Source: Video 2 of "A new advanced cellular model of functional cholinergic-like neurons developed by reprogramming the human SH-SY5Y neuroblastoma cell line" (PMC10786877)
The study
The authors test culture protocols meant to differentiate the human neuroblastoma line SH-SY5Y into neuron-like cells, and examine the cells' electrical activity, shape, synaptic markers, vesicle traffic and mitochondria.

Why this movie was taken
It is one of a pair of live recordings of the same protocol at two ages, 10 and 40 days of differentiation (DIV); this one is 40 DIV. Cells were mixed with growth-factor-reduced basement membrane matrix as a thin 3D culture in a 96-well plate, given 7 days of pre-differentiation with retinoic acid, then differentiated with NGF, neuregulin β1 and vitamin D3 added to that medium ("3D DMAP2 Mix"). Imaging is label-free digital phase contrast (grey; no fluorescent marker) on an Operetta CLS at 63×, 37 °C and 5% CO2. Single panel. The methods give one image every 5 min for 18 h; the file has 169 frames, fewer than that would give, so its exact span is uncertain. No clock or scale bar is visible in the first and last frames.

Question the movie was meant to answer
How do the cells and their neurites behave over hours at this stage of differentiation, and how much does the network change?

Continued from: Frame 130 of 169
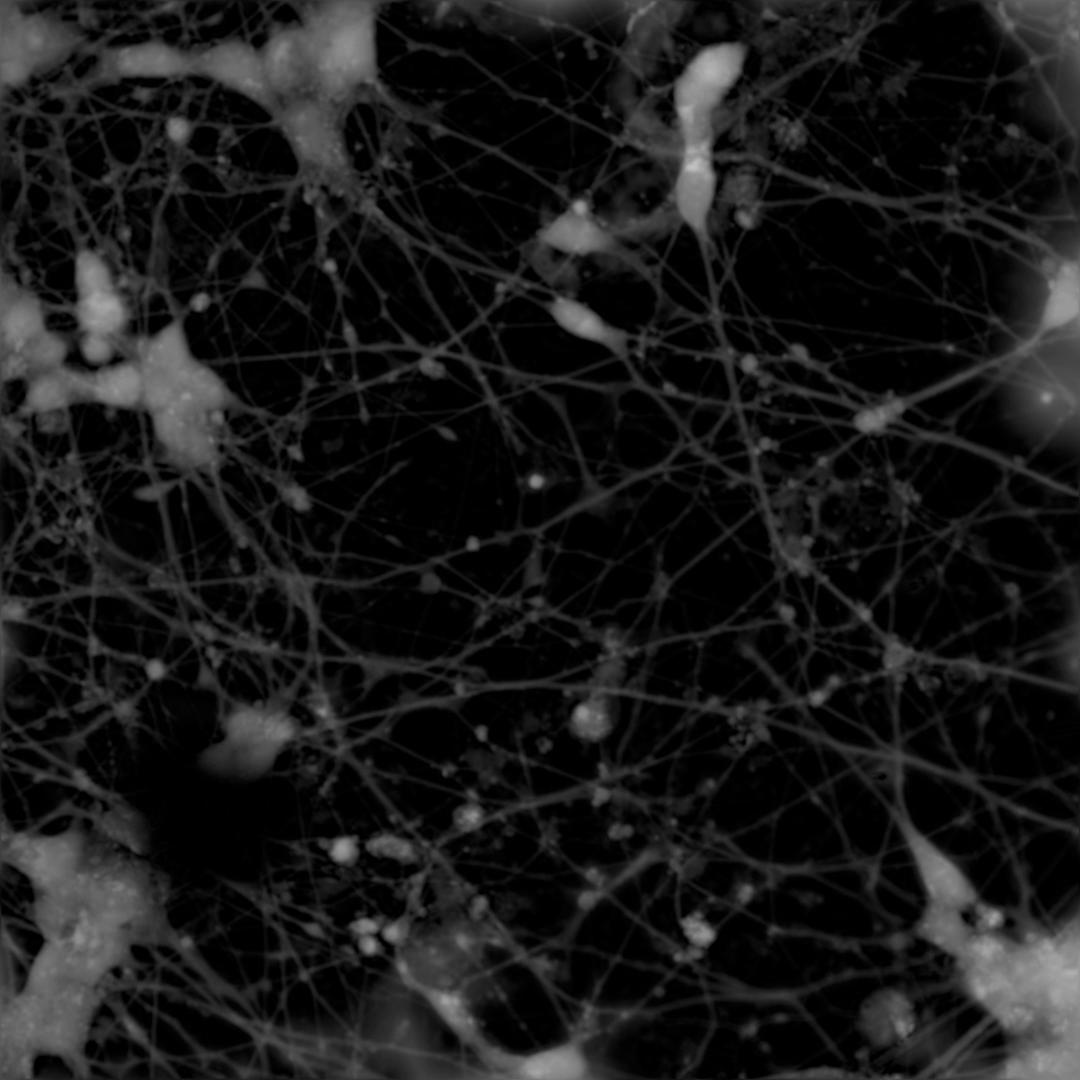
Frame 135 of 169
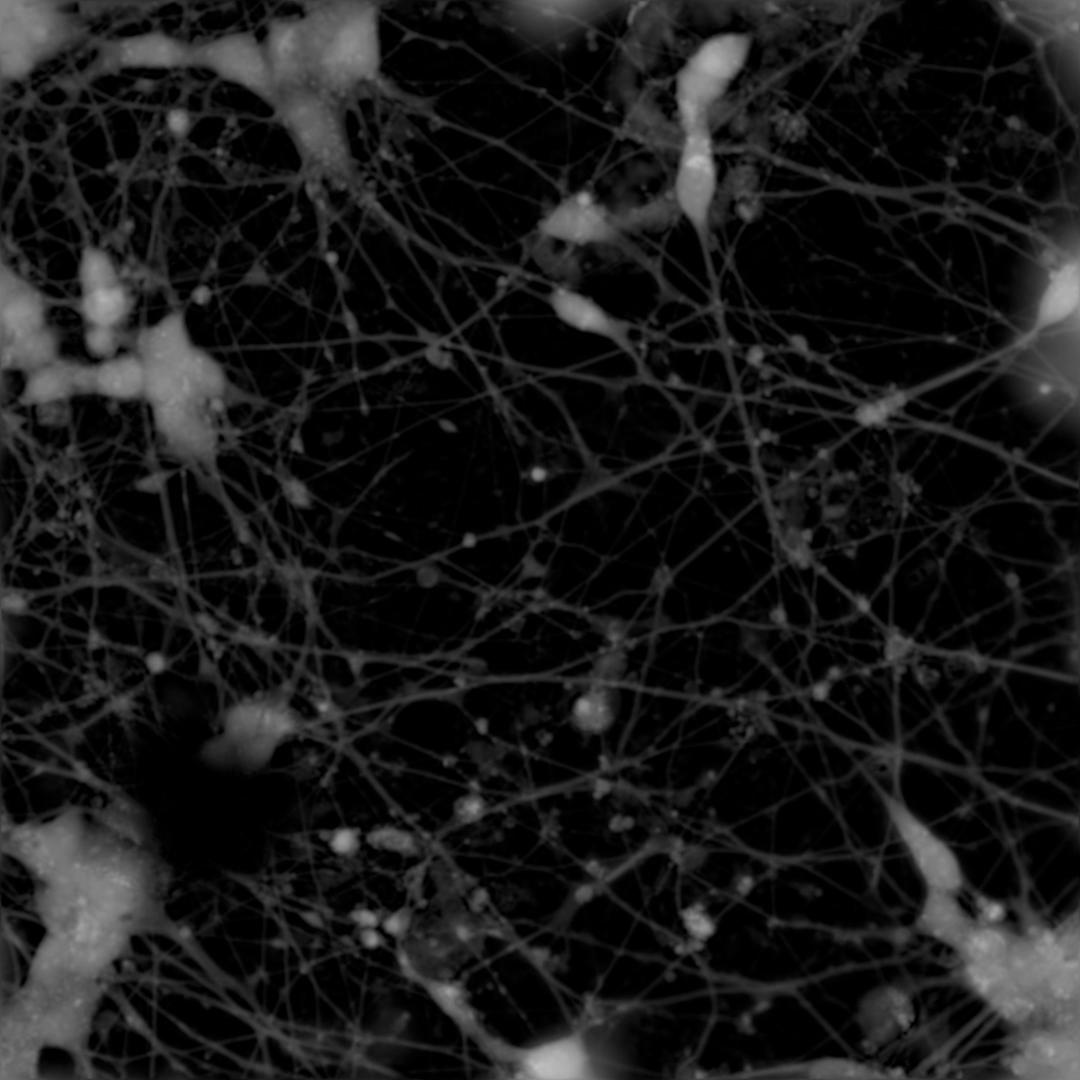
The wedge beside the lower-right clump now looks like a single soma working its way out. Over about 25 minutes (at the stated interval) its body swells into a spindle partway along the cone, while a narrower waist forms between it and the clump. Its pointed front advances along the upright neurite by more than the shared drift, yet the small rounded body at its base keeps its place. A bulge moving forward ahead of a thinning rear fits soma translocation, probably with the nucleus being pulled or squeezed along the process, better than a passively stretched clump margin. Tension from the cable may still contribute, and the cell remains attached.

The degenerating soma nearby stays dim and granular, further weakening a reversible shape change. At the right-hand edge, the returning cell mass stays almost unchanged on its bundle, and the central cells and main routes hold, so this departure is a local event within a stable network.

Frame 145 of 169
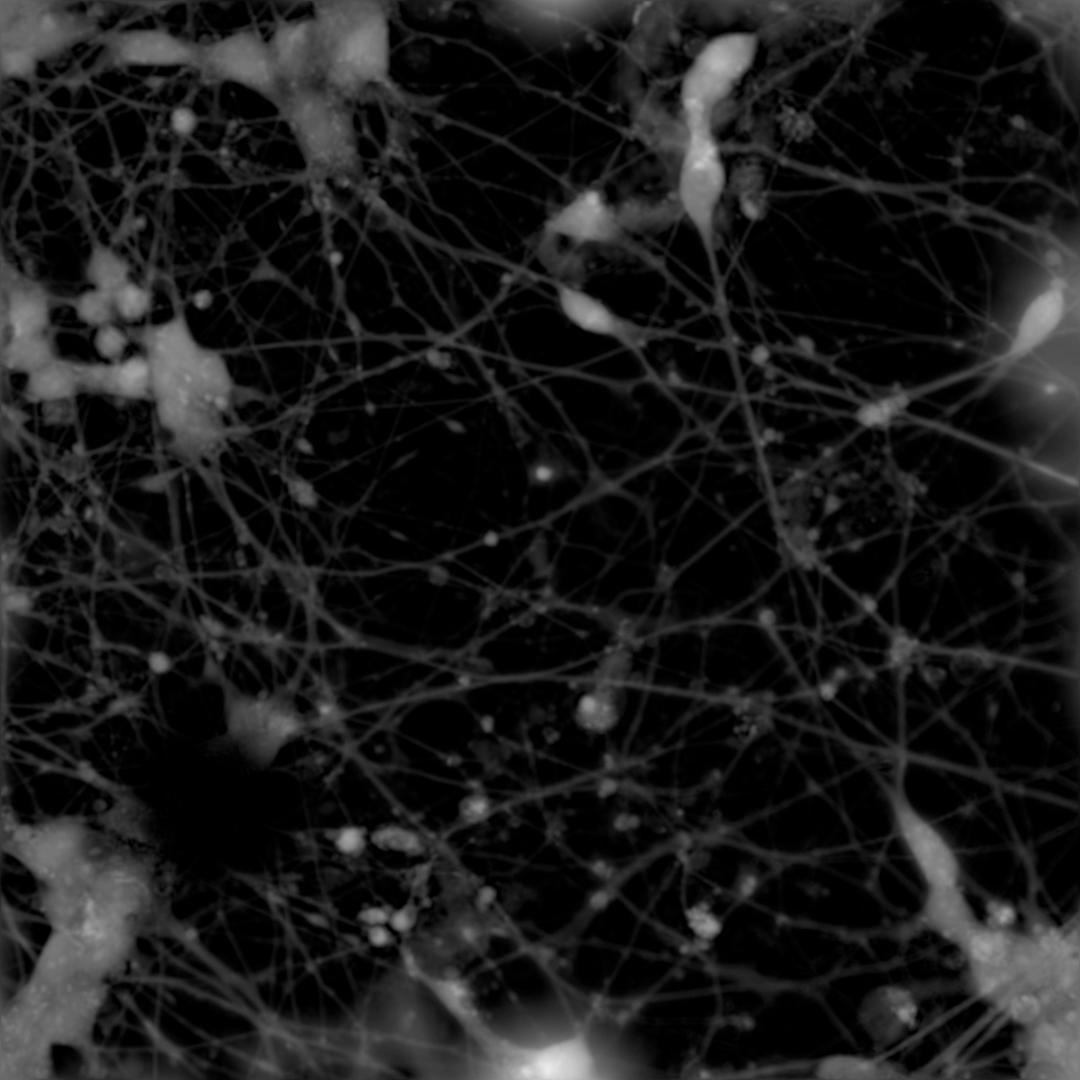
The spindle-shaped soma at the right-hand edge glides back into the network along the bundle it had left by, against the shared drift, and its far end narrows clear of the border. Because a margin of cell stayed at that edge throughout, this is most likely the same cell reversing. Somata here can thus travel either way along one track.

In the left clump, the teardrop at the upper margin, already showing stacked lobes, appears between one frame and the next as three separate round lobes above the rounded cell beneath. Apoptotic blebbing could split a cell this way, but so complete a change in a single 5-minute step, while a neighbouring soma also sharpens, suggests that focus contributes. Several small rounded cells with weak contacts explain it as well; neither debris nor swelling is seen, so death is not shown.

The wedge cell pauses: its tip gains nothing beyond drift and its waist becomes less marked, so its exit is not steady. The granular soma beside it stays unchanged. The main routes hold.

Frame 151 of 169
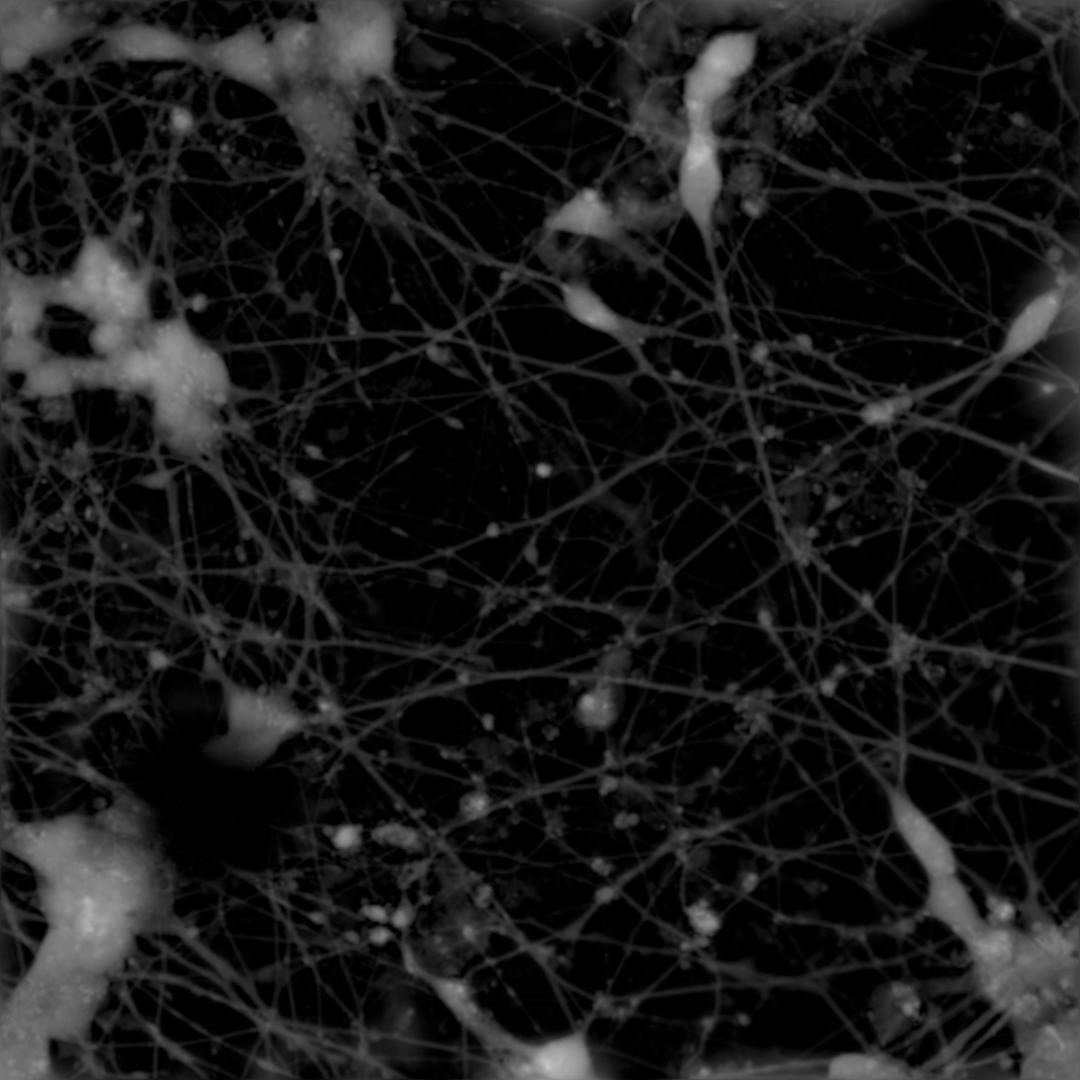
The wedge cell resumes its exit from the lower-right clump. Over about 30 minutes (at the stated rate) its waist sharpens again and, with its pointed front, edges along the upright neurite beyond the shared drift. Behind the waist a second thick segment now stands clear of the clump on a narrowing base. Either one stretched cell is being drawn out, or a second soma follows the first in tandem; moving along a shared track, as neurons do in chains, would produce the latter.

In the left clump, the separate round lobes close up into a broader mass, which grows smooth-edged and joins the neighbouring somata around a small gap. The lowest lobe goes dark for two frames while its neighbours stay, then returns in the same place, so imaging affects how separate the lobes look. Apoptotic bodies would not be expected to regroup like this; rounded cells rejoining through adhesion and cortical tension is likelier.

At the right-hand edge, the spindle-shaped soma creeps slightly further into the network. The granular soma shows no recovery, still consistent with degeneration. The long neurite routes hold throughout, so regrouping stays local.

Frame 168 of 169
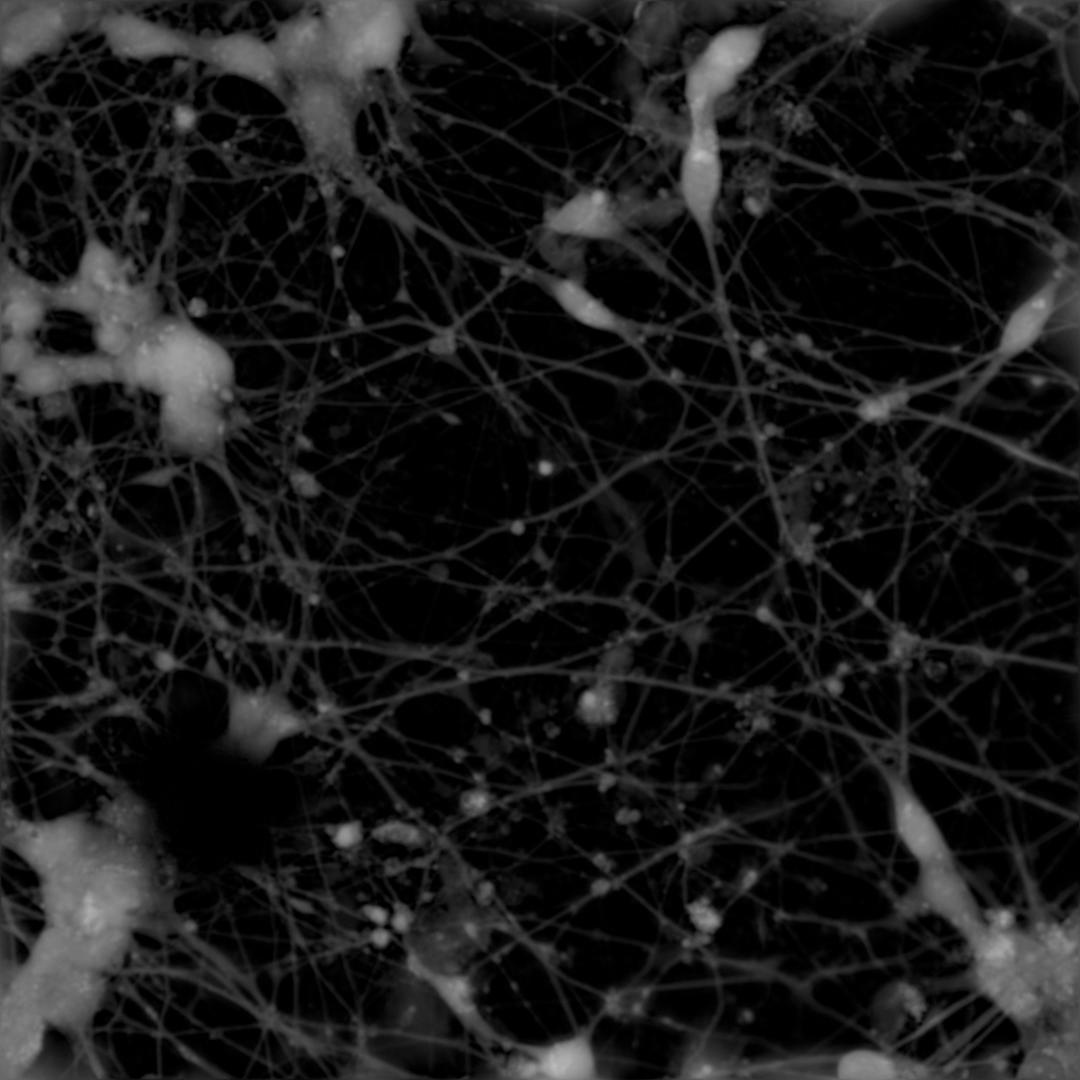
The network closes the recording with its long routes largely unchanged, while the somata tethered to it are still reshaping over about 85 minutes (at the stated interval). Beside the lower-right clump, the wedge cell and the thick segment behind it stand further out: their pointed front and the waist between them creep a little along the upright neurite, and the stalk joining them to the clump thins. Two somata leaving in tandem, or one long cell with its nucleus in front, would look like this; without a nuclear marker the two cannot be separated. They remain attached.

The upper part of the left clump draws in from a broad mass to a narrow point facing a neurite, and the lower soma grows rounder and smooth-edged. Neither part breaks up, which favours regrouping through adhesion and cortical tension over apoptosis. Near the centre, the curved cell's former partner creeps back slightly toward the upper clump, so its sliding is reversible too. The soma at the right-hand edge slims with little net travel, and the granular soma shows no recovery.

Across the movie, 40-day cells thus reposition within a durable scaffold, with remodelling mainly local bundling, unbundling and process withdrawal. Firing and synaptic function remain untested here.

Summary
The cells live on a network of adherent, tensioned neurites, probably held by microtubule cores and pulled by actomyosin. At the stated interval, the recording spans about 14 h. Most long routes persist while somata move along them. Near the right edge, a spindle cell pauses, glides about 2–4 h in (frames 23–48), lies mostly beyond the edge by about 7.5 h, and most likely the same cell glides back from about 9.5 h. Near the centre, two touching somata separate by about 4 h. The left clump withdraws its mass from the thick cable over the first 6 h, leaving thinner neurites behind. By the lower-right clump, a soma's leading process detaches just before 4 h; the strands it was joined to merge by about 4.5 h, and others at 7–7.5 h. A wedge-shaped cell then works its way out of that clump from about 9 h, with a second thick segment behind it, but stays attached. The soma beside it rounds up, regrows a process, contracts abruptly at about 8.7 h and is swollen and granular by about 9.7 h, probably dying. I saw no clear division.

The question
The movie answers the question partly. It shows clearly that somata are mobile and change shape, with pauses and reversals, while the main neurite routes last: compare frames 1, 39, 82, 130 and 168. The network changes mostly by neurite bundling (48–56, 82–93), unbundling (78–86), process withdrawal (46–64, 95–96, 105–106) and clump reshaping (1–39, 82–168). Finer neurites cannot be followed reliably through the dense mesh, so their turnover is unmeasured and growth-cone behaviour remains unclear. In the paired 10 DIV recording, sparse cells extend, branch and retract processes across open ground, and one soma rounds into two lobes and gives two somata, probably by division. The older culture is thus denser and more bundled, but one field each, at such different density, cannot rank their stability. That file's length fits 18 h at 5 minutes, which supports the interval used here; this one is simply shorter. Focus haze and drift limit rates, and functional maturity cannot be judged.

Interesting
1. Somata travel along existing neurites and can slide back (right-edge cell, frames 23–56 and 135–161; central cell, slightly, 148–168). The cells may retain migratory machinery despite elaborate wiring. I am confident of the movement, not its motor. Label nuclei and microtubules, then inhibit myosin II or dynein; cut the leading process by laser to test towing.

2. A process lets go, the strands it pulled on then merge, and later a clump margin sharpens and a soma emerges along the merged cable (46–168). In other axons a fall in tension promotes zippering (PMC5478281); the same may happen here, and the cable may then guide exit. The sequence is moderately clear, the causal link a guess. Cut a side process by laser and watch for merging; block NCAM or L1 adhesion.

3. One soma loses its process, rounds, regrows a process, then collapses into two lobes, rounds, swells and turns granular (46–118). Repeated loss of adhesion may precede death. Death is probable, its type uncertain, and this is a single cell. Image annexin V and a membrane-impermeant dye, with a cell-cycle reporter to exclude attempted mitosis.

